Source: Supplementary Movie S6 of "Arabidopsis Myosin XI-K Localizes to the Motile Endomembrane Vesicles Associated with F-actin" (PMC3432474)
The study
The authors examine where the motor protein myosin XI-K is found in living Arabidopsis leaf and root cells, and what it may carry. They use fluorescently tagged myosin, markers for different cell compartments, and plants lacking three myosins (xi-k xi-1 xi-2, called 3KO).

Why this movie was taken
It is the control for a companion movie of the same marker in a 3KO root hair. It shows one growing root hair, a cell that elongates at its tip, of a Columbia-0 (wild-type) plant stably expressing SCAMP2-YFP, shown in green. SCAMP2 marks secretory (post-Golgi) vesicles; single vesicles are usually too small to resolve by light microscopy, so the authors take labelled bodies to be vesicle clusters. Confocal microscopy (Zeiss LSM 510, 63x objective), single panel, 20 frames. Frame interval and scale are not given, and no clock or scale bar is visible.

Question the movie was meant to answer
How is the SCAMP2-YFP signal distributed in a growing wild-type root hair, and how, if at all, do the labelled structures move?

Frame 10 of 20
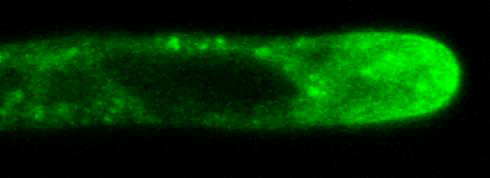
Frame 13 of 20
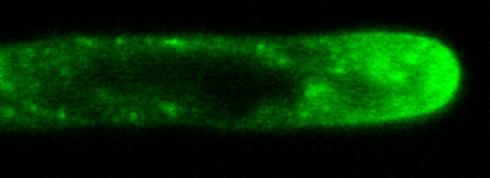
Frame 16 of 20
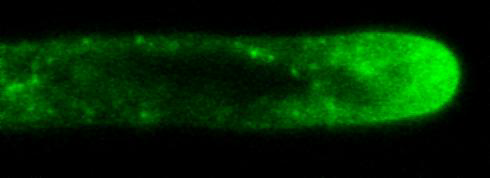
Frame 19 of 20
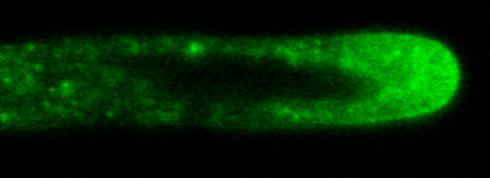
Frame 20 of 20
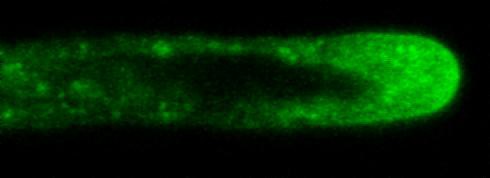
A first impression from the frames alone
The long-lived SCAMP2 clump seems to split, feeding one fragment into each opposing lane. Seen: a clump holds near the vacuole's tipward edge, recognisable on and off from about frame 4 and clearly in frames 9-13. It broadens in frame 13 and is drawn out across the hair in frame 14. In frames 15-16 a small piece lies nearer the baseward lane, while a larger patch lies in the opposite flank and sits farther tipward at each step, possibly until frame 17. Inference: the neck could be the slow centre of a circulating flow, where cargo lingers until it is shed into lanes running opposite ways. The notes report thinning and break-up but not fragments leaving in opposite directions. Links between fragments are uncertain at this frame spacing.

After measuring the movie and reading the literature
A vesicle clump disperses as cytoplasm bridge opens
In one wild-type root hair (one event), a bright patch of secretory-vesicle marker sat nearly still in a bridge of cytoplasm for about five frames, then was drawn out across the cell and vanished as the bridge faded; small bright pieces then appeared on both flanks, but the movie cannot show that they came from that patch.

The split cannot be shown: 1 event in 1 hair, and the decisive tests (photoconversion, fast z-stacks, more wild-type hairs) cannot be run on this material.

A growing root hair holds secretory vesicles at its tip, while cytoplasm streams along a vacuole in the shank. Here a bridge of labelled cytoplasm separates the main dark space from a dimmer one nearer the tip. The first reader saw a long-lived clump in the bridge split and feed two opposing streams.

The clump is real. In frames 10-13 it moves no more than about 4 pixels per frame, while material in the upper lane travels some 20-28 pixels baseward. In frame 14 it is drawn out across the hair; in frames 15-16 a small piece lies up and baseward and a diffuse patch down and tipward. Continuity back to frame 4 is not secure. The outline is stable, so drift is excluded; bleaching was corrected.

The links are ambiguous: eight candidates in each of frames 15 and 16, and undecided brightness. Paired opposite links were uncommon elsewhere, 2 of 71 blobs, but the criterion was set afterwards. The upper piece stops beside the dark edge rather than entering the fast lane, and the lower patch is lost by frame 17.

What is seen clearly is the bridge fading. With the clump masked, it declines from frame 10, whereas the clump holds its brightness until frame 14 and drops at frame 15. By frame 18 the two dark spaces are continuous in the plane, and the vacuole tip then lies at x 334-350 against 292-300 in frames 9-15. The upper flank brightens, the lower does not steadily. In an earlier bridge fading in the same movie neither flank brightened by frame 4, so retreat into the flanks is not a rule. A strand also fades in the mature XI-K hair without any visible split.

A slow point is not established: once the clump is masked, the flow in the neck is undefined, and later rows change sign with window choice.

I favour a bridge that opens or leaves the plane, its clump dispersing into moving flanks. Vacuole identity, fusion and cause are inference.

The paper uses this movie only for rapid processive transport. Subapical turnaround and a mobile vacuole membrane are known in root hairs. What remains new is one unrepeated clump dispersal.

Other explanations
1. The clump truly splits at the slow centre of a circulation and feeds both lanes (first reader), about 0.13. For: low-speed site, transverse stretching, displacements in the sense of each lane, uncommon by chance gates (1 event; 2 of 71 others). Against: A stalls beside the gap; B is lost by frame 17; with the clump masked the flow at y 82-90 in frames 9-15 is undefined (5-95% -14 to +16 and -11 to +2), so the slow point is not established; in frames 14-20 the row y 74 changes sign between two window choices (-8 in a check, +4) and y 66 is -5 with -12 to +2. Only the lower flank (y 114, +5, 4 to 9) is directionally firm in frames 14-20; the upper (y 66, -9, -10 to -1) is firm in frames 9-15.

2. Wrong links: the clump leaves focus and A and B are other bodies, about 0.22 (could also occur with the best explanation; counted here when no bridge opening is involved). For: 8 candidates per link, 14-16 blobs in the neck region per frame. Against: nearest links are short, (-9,-6) and (+4,+6) px from the two maxima.

3. Noise, bleaching or compression alone, about 0.05. For: bleaching and block edges. Against: clump disc at 1.85-2.03 times mean for frames 9-14, bleach-corrected.

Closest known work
Nearest, opened in passages: PMC3953408. Arabidopsis root hairs have circular F-actin bundles starting subapically; mitochondria turn around rapidly on them, and circulation and reverse-fountain streaming are the usual bidirectional forms. Same: opposed motion and a subapical turning zone. Different: mitochondria; no SCAMP2 clump, parking or splitting in the passages read. Left as new: only one unlinked clump dispersal.

PMC4195547, opened in passages: GFP-VTI13 marks the root-hair vacuole membrane and mobile endosomes; the membrane changes shape in an actin-dependent way. Same: a moving vacuole edge beside moving endosomes. Different: no bridge fading tied to a clump.

PMC3792037, opened in passages: vacuoles approach the tip of root hairs after latrunculin B. Same: vacuole invading tip cytoplasm. Different: drug-induced, other marker.

PMC4591342, not opened (abstract): streaming by particle image velocimetry in Nicotiana; similar method only.
PMC4180857, not opened (opening lines): RabA1d at the TGN in growing root hairs.

Searches for vesicle-cluster fission and for stagnation points in tip-growing cells gave no match. Toyooka et al. 2009, cited for SCAMP2 clusters, was not read.

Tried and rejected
Blob linking: too many candidates. Brightness conservation: scatter too large. Velocimetry for a stagnation point: recovers an imposed shift (-6,+2), but with the clump masked the neck rows are undefined or change sign with window choice, and frame-shuffled rows y 58 and y 66 gave a spurious consistent direction, so weak rows are not relied on. Width at x 200-310 as a plane check was discarded because the threshold also counts the dark interior. Flank gain as a general mark of bridge opening: failed in the earlier fading. Row flow in S4, S5, S7: no matching opposed lanes; frame intervals unknown, so speeds are not compared between movies.

